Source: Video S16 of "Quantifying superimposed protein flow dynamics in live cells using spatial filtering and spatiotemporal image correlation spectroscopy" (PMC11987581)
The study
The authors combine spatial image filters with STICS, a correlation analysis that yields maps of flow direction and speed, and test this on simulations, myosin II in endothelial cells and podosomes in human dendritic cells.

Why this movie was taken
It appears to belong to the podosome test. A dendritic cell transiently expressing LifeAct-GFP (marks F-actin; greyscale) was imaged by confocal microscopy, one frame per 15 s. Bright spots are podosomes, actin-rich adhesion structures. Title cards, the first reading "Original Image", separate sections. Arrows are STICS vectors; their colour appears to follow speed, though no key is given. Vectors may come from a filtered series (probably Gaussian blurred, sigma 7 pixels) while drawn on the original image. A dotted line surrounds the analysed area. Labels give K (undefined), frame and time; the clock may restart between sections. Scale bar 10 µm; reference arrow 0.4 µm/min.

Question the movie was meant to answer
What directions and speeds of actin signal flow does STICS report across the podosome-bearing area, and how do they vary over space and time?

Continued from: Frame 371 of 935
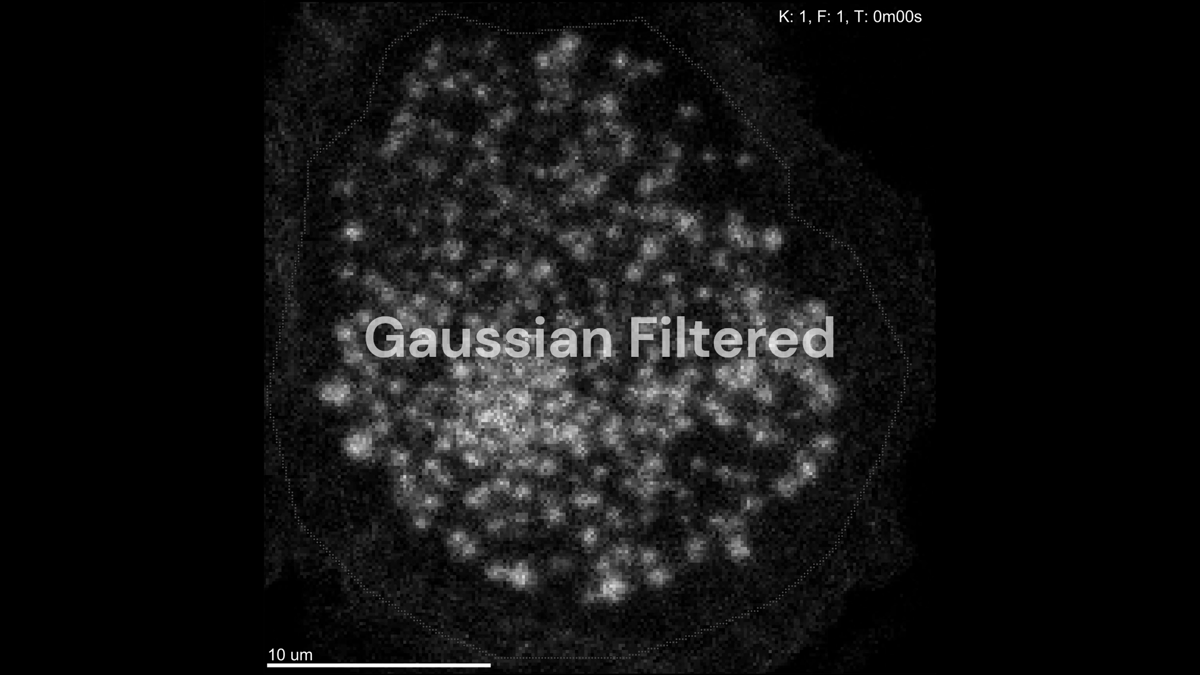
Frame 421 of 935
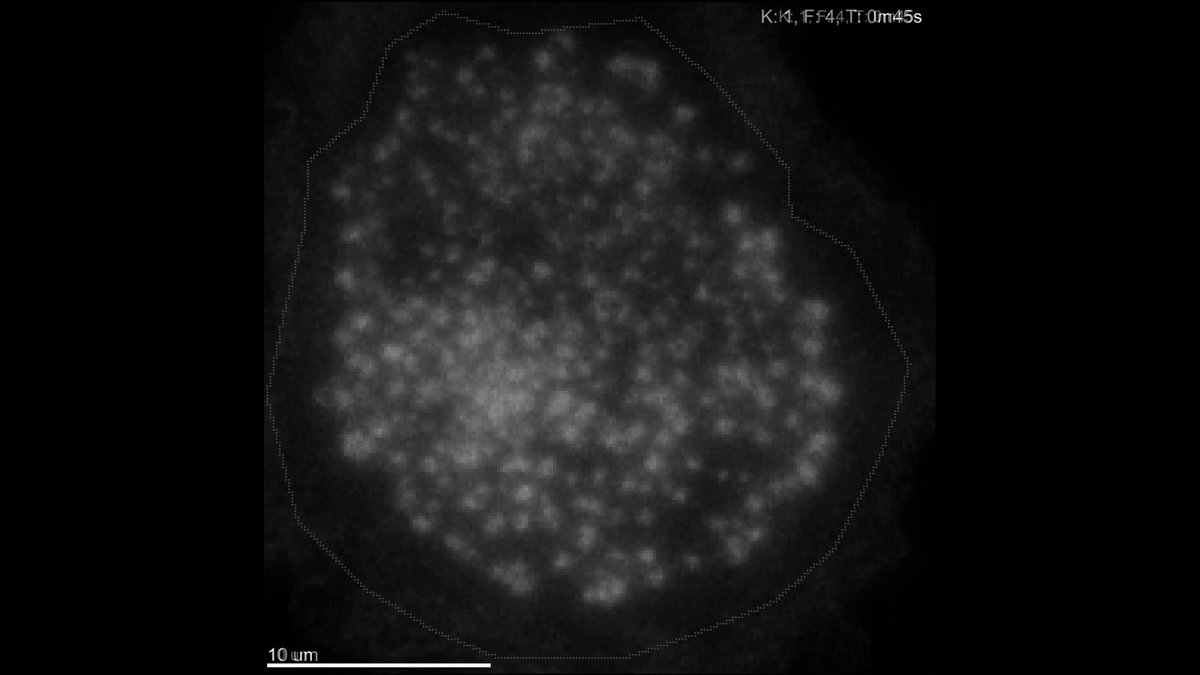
The dendritic cell has not lost its podosomes. The lower contrast at 45 s is the unfiltered image dissolving into what is probably its Gaussian-blurred version, and the clock still covers the same 0-45 s.

As individual cores recede, the cluster's coarser actin organisation emerges. F-actin is densest through the hazy patch and its flank, moderate along the margin beside the core-poor pocket, and low in a broad band between the haze and the sparse end. This probably reflects local podosome density plus inter-podosome actin. If the blur reaches about 1 µm, near the spacing between cores, a single assembling or dissolving podosome will merge with its neighbours, and the next vectors should report groups of podosomes. Lopsided turnover within a group could still mimic flow.

Near the cluster's middle, small F-actin spots appear to ring a dark gap about 1 µm wide at both 15 s and 45 s. They are possibly cores around a vacant site, although a ring-shaped actin structure cannot be excluded.

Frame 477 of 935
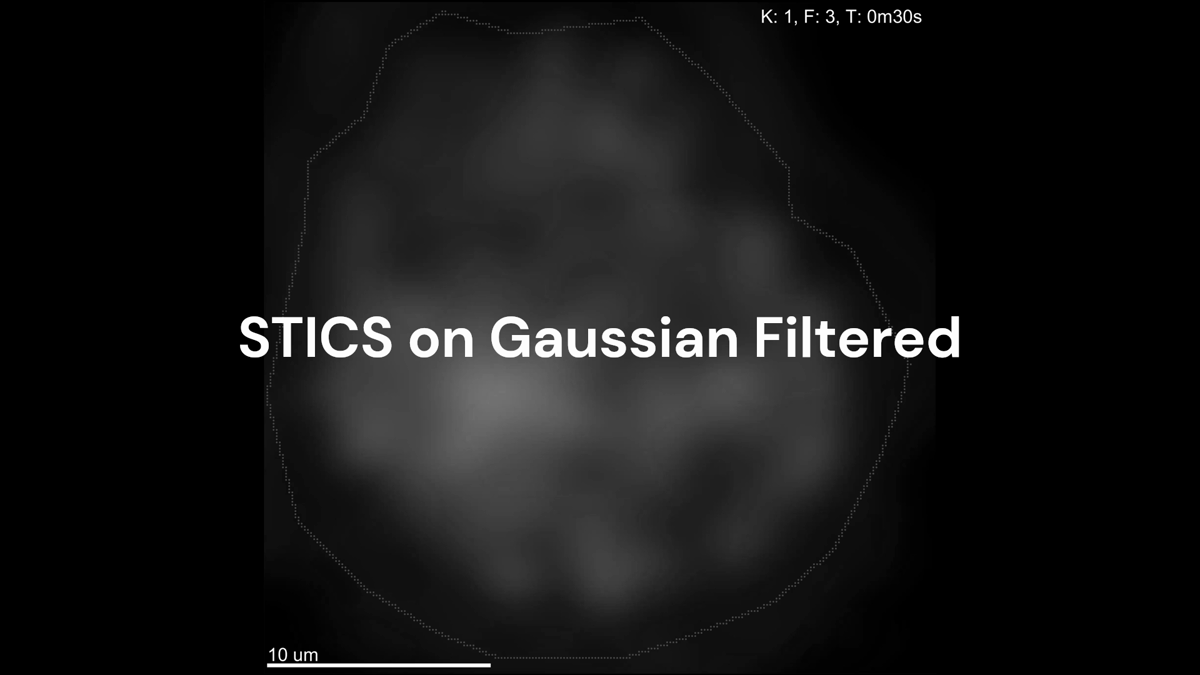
The podosome cluster is redistributing F-actin among groups of podosomes, not only core by core. The blur hides individual cores, and the same 0-45 s replays. Over that window, the largest gain is in the dark gap at the sparse end, where group-level LifeAct-GFP signal roughly doubles. F-actin also rises by about half on the side of the haze facing the nearest margin, and by about a third in the flank group nearer the sparse end. The largest loss, about 40%, is in the marginal group where the clump loosens; the band leading inward from it fades and breaks up, and the haze weakens and broadens toward the nearby margin. The core-poor pocket stays dim.

These shifts span several micrometres, whereas flow at 0.4 µm/min would carry actin only 0.3 µm. Unequal assembly and disassembly across neighbouring podosomes is therefore likelier than bulk transport. Mean signal over the cluster changes by only about 5%, and opposite changes argue against bleaching or a uniform focus shift, although local focus could contribute in the haze. My earlier emphasis on a persistent layout needs qualifying: regional actin content changes within 45 s. The title announces filtered STICS, but no vectors are drawn yet.

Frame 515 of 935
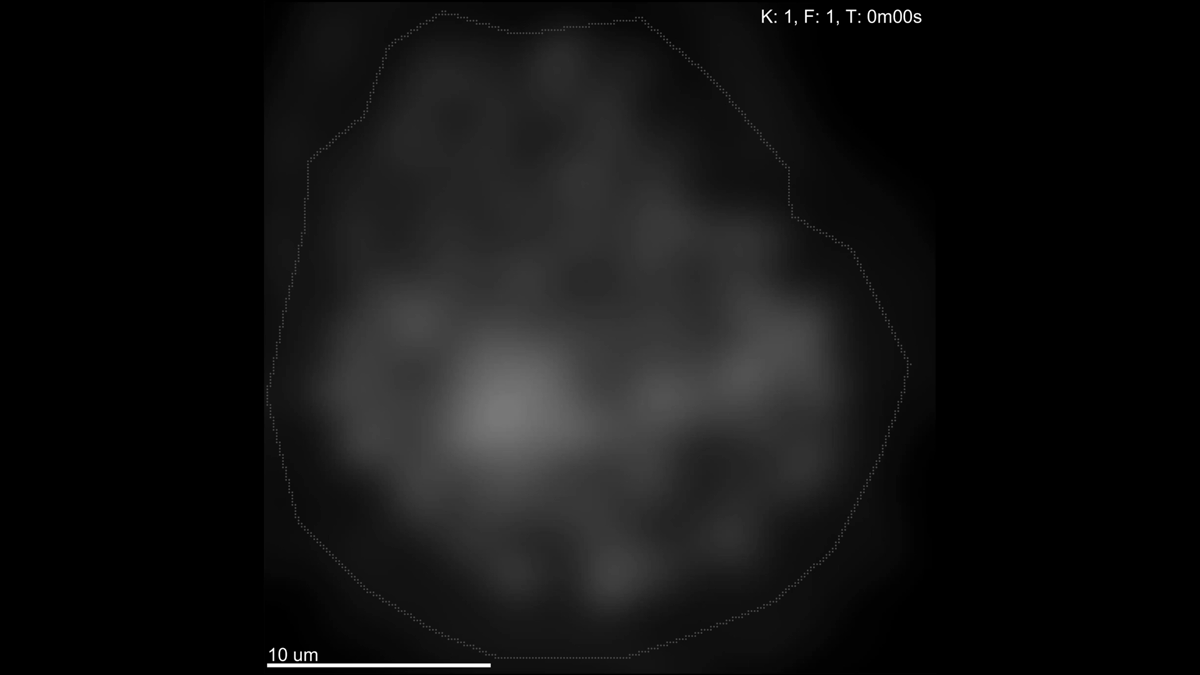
The podosome cluster has returned to time zero, so no new cell time has passed, but the cleared title exposes the marginal F-actin group where the clump loosens. Read forward, its regions remodel at different times. This marginal group is strong at zero and has already dimmed by 15 s. The band leading inward from it lasts to about 30 s and is broken by 45 s, while the peak in the hazy patch stays compact at 15 s before weakening and spreading.

Because blurring suppresses grain, the marginal loss is unlikely to be noise alone, and the staggered timing makes a single focus shift a poorer explanation. If the marginal group had instead moved to the flank group about 4 µm away that strengthens by 30-45 s, its actin would have travelled several µm/min, well above the reference speed. Staggered local disassembly and assembly remains likelier, although one pass cannot tell a travelling turnover wave from independent fluctuations. No filtered vectors are drawn yet.

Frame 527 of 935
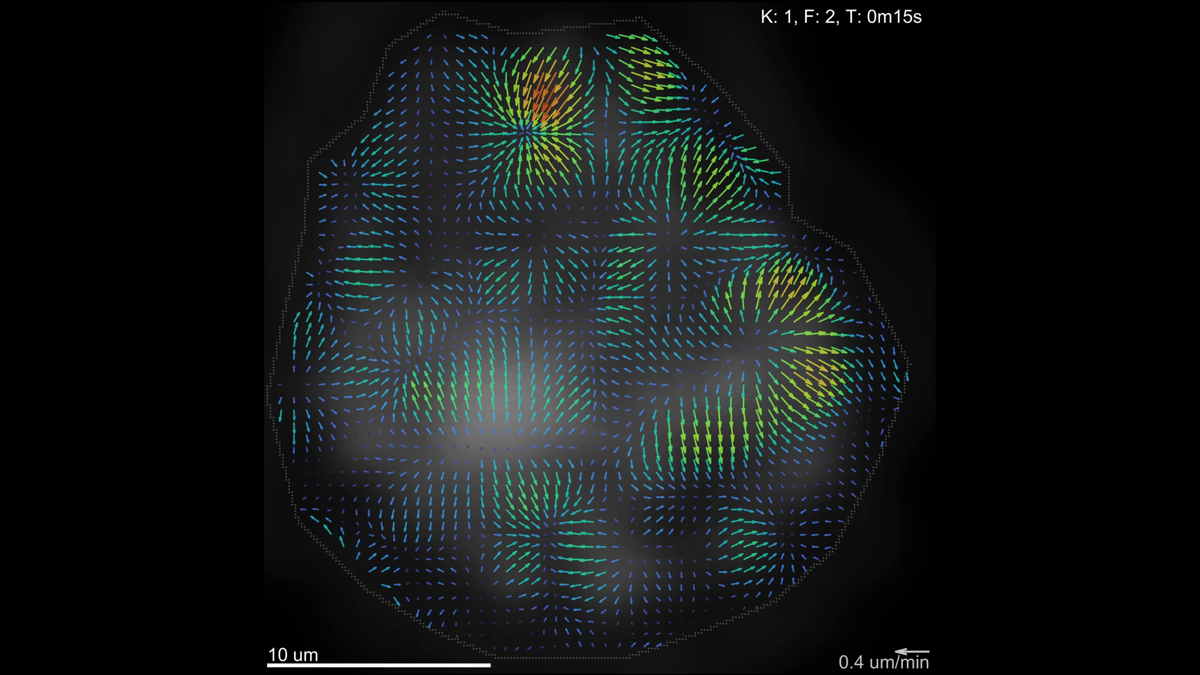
The podosome cluster shows no single actin stream even when F-actin is followed by groups of podosomes. The filtered STICS map, over the same opening window, keeps the first map's main patches: vectors through the haze point toward the sparse end, those entering the core-poor pocket point the opposite way, and the fan still leaves the loosening marginal group. These patches therefore do not depend on individual cores or image grain, though their smoothness partly comes from blurring. Speeds are a little lower, with the fastest near 0.3 µm/min.

Many vectors run from denser F-actin toward dimmer gaps. The fan originates in the marginal group that loses signal by 15 s, while vectors, including the fastest, converge on the dark gap at the sparse end, which already gains signal by 15 s. Such sources and sinks would be expected if dense groups disassemble as sparser sites assemble, probably through staggered turnover. Inward actomyosin pulling could also create a sink, but even 0.4 µm/min moves actin only 0.1 µm between frames, so slow transport remains possible. Persistence over time is still untested.

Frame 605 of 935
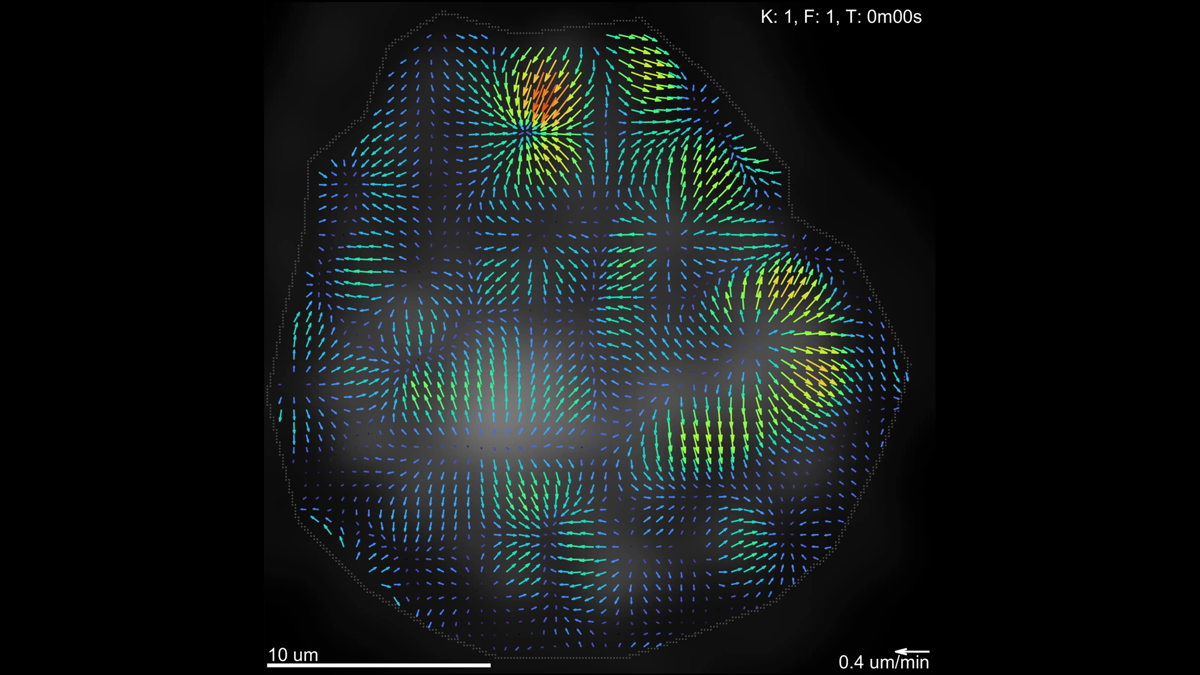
The podosome cluster has passed through no new cell time: the same 0-45 s replays under one fixed filtered map (K still 1), so persistence of the flow patches remains untested.

The replay does sharpen where F-actin is being lost. The band between the cluster's middle and the loosening marginal group is continuous at time zero and faded by 45 s. Vectors are short along its axis and point away on both flanks, not along it. The haze behaves similarly: the earlier note gave only its inner side, but on its marginal side vectors point toward the margin, while its peak weakens and broadens. Divergence from two fading ridges fits net disassembly there, probably of many cores together, better than actin streaming along the band.

The matching gain is real. Where the fastest vectors converge at the sparse end, group-level F-actin signal about doubles over the window, the strongest rise in the cluster, although the crowded arrows hide much of it. Inflow at 0.3 µm/min into a gap about 1.5 µm in radius would add at most about a third of the surrounding F-actin density in 45 s, less than is gained, and the surroundings are not depleted. Local core assembly is therefore the likelier source.

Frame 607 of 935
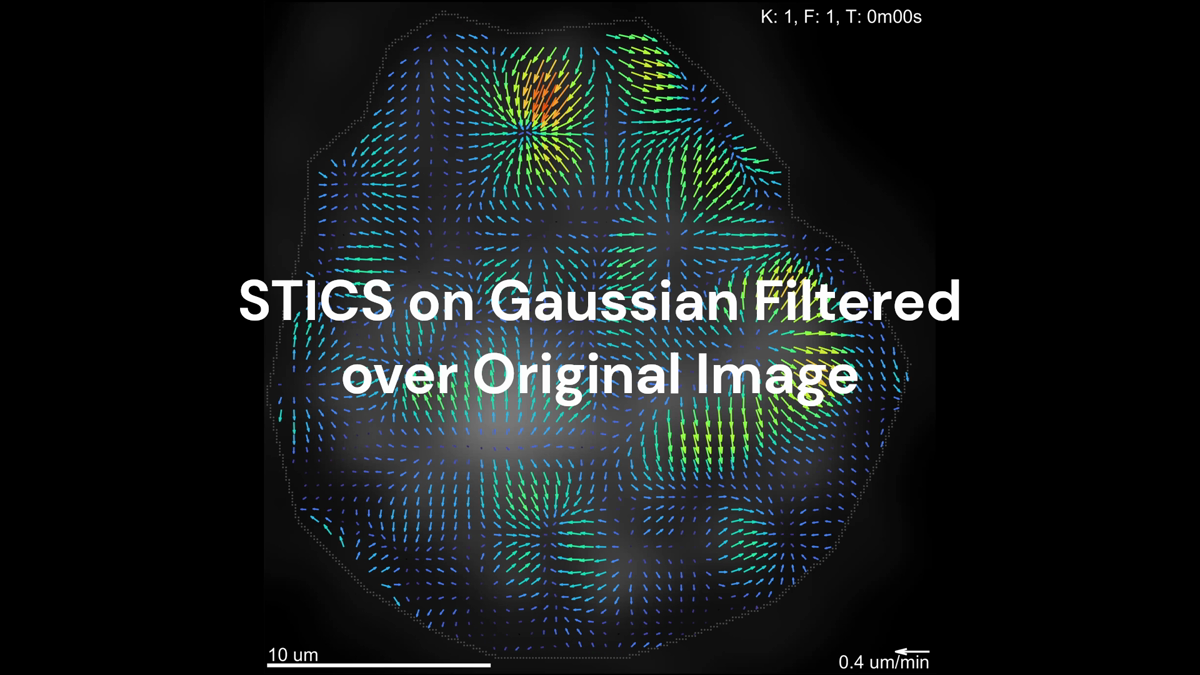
The dendritic cell's podosome cluster has not changed: the clock still reads zero, and the F-actin pattern and every vector are the same as before. Only a title has appeared, announcing that the filtered map will next be laid over the original image. No podosome assembly, loss or movement can be inferred from this step.

The fixed map does show a second, slower meeting point at the margin flanking the loosening group. Vectors converge there from the cluster interior and from the edge, with no dense F-actin peak at this time. Like the sink at the sparse end, this stretch of margin brightened by 45 s in the replays already shown, so it is probably a site about to gain cores, although weak signal toward the edge makes individual directions unreliable.

Restoring individual cores beneath the group-level vectors should help separate the mechanisms. Cores shifting together along the arrows would favour actomyosin-linked movement, whereas cores fading at sources and brightening at sinks without shifting would favour staggered turnover.

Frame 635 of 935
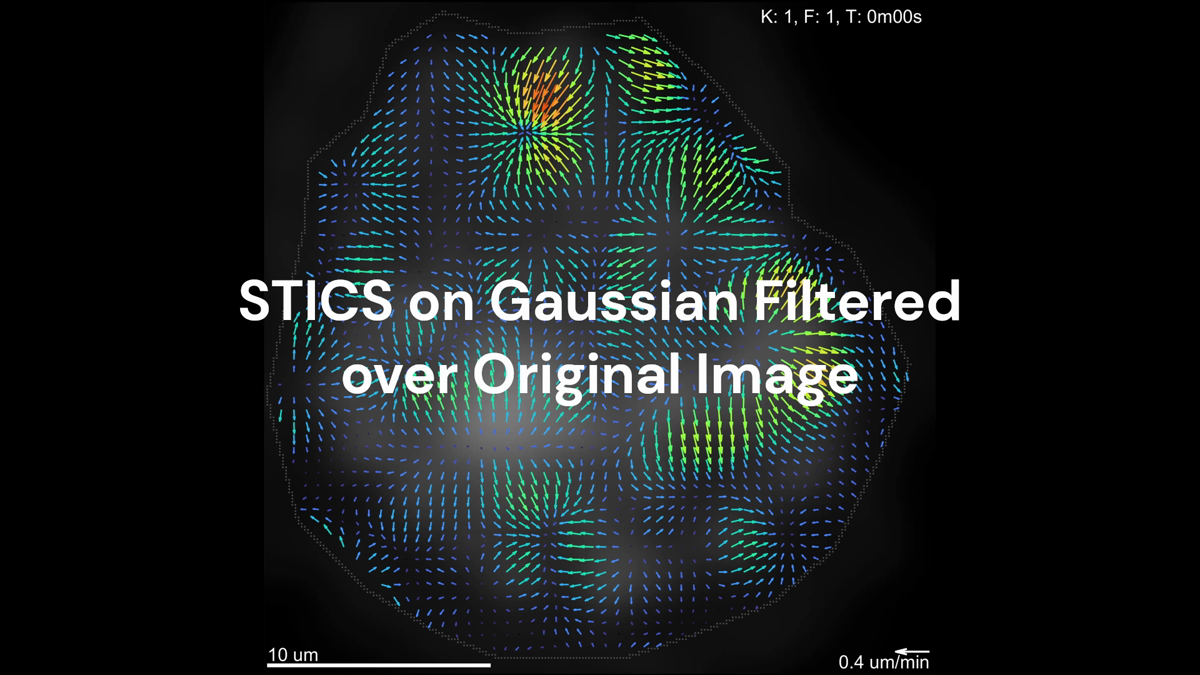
The dendritic cell's podosome cluster has passed through no new cell time: the clock has run 0-45 s and returned to zero under the same fixed vectors (K still 1), and the F-actin is still shown blurred beneath the title. The haze weakens and spreads by 45 s and is compact again only because the window restarts, so this is no recovery by polymerisation, and the map's persistence remains untested.

The map does qualify the description of vectors pointing from the haze toward the margin. They appear to stop a few micrometres away, in a dimmer gap, where vectors from the neighbouring marginal group meet them. The inferred flow there therefore ends inside the cluster and gives no sign of actin being exported to the cell edge. The haze's marginal edge loses about a fifth of its group-level F-actin over the window, while the meeting point gains about a quarter, mostly after 30 s. Loss and gain on neighbouring sites fit staggered turnover; actomyosin pulling into the gap could add to it, but at these speeds would carry actin only about 0.1-0.2 µm.

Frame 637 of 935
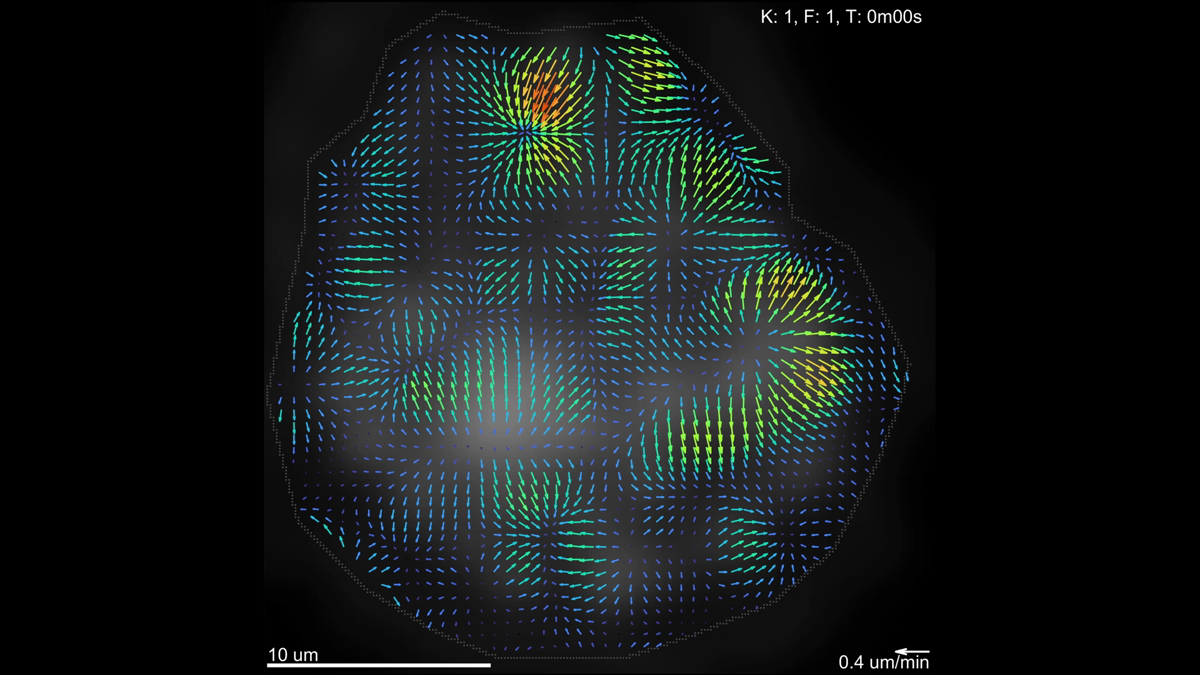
The podosome cluster has not changed: the title has cleared, but the clock still reads zero and both the blurred F-actin and the vectors are the same. Persistence of the flow patches remains untested.

The uncovered marginal group does show how its fan relates to F-actin. Vectors are nearly absent over the dense centre, longest about 3 µm away where LifeAct-GFP signal falls off, and short again before the cluster's outline. Toward the neighbouring margin they also dwindle over a weaker F-actin patch. Inferred speed is therefore highest on the group's flanks, not where F-actin is most abundant.

A peak losing cores in place, as this one does by 15 s, could produce this pattern, because STICS may read fading flanks as outward displacement. Actin spreading from the group would also give a still centre, so the geometry alone cannot exclude slow actomyosin-driven movement. The short vectors near the outline give no sign of strong export beyond the cluster.

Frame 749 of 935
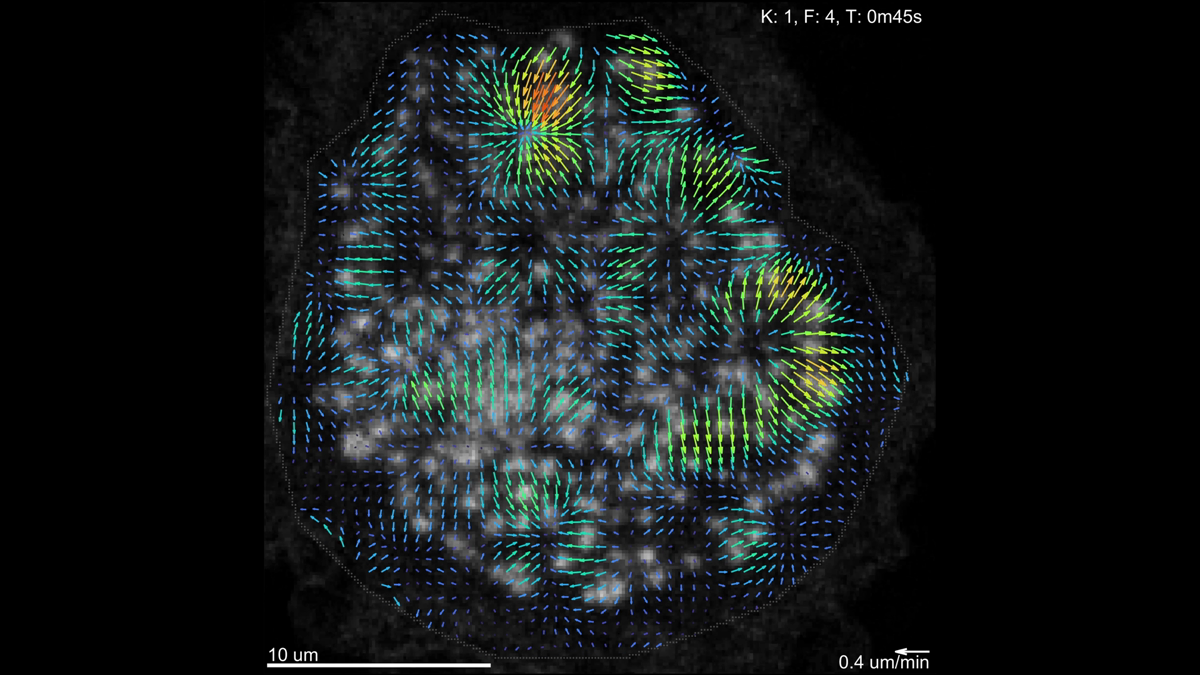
The podosome cluster is losing F-actin where the group-level vectors diverge and gaining it where they converge. With individual cores restored, the same 0-45 s replays under the fixed filtered map. The crowded marginal group at the fan's origin opens into a dark gap by 30 s while cores persist along its outer side. Along the haze's marginal edge, where vectors part in opposite directions, F-actin is dense at time zero, but a dim slit about 1 µm wide crosses part of it by 45 s.

The gain at sinks is also visible. At the sparse end, the gap where the fastest vectors meet fills with several cores by 30-45 s, partly hidden beneath the arrows. Between the haze and the nearest margin, one core brightens by 45 s on the approach to the meeting point, which rises more modestly. This supports my earlier link between convergence and core growth.

The cores do not ride along the arrows. About a hundred traceable ones shift on average only 0.02 ± 0.01 µm along them between 15 and 45 s, against about 0.07 µm if they moved at the mapped speed. Local assembly and disassembly therefore probably explains most of the map; actin moving past the cores would not be seen this way.

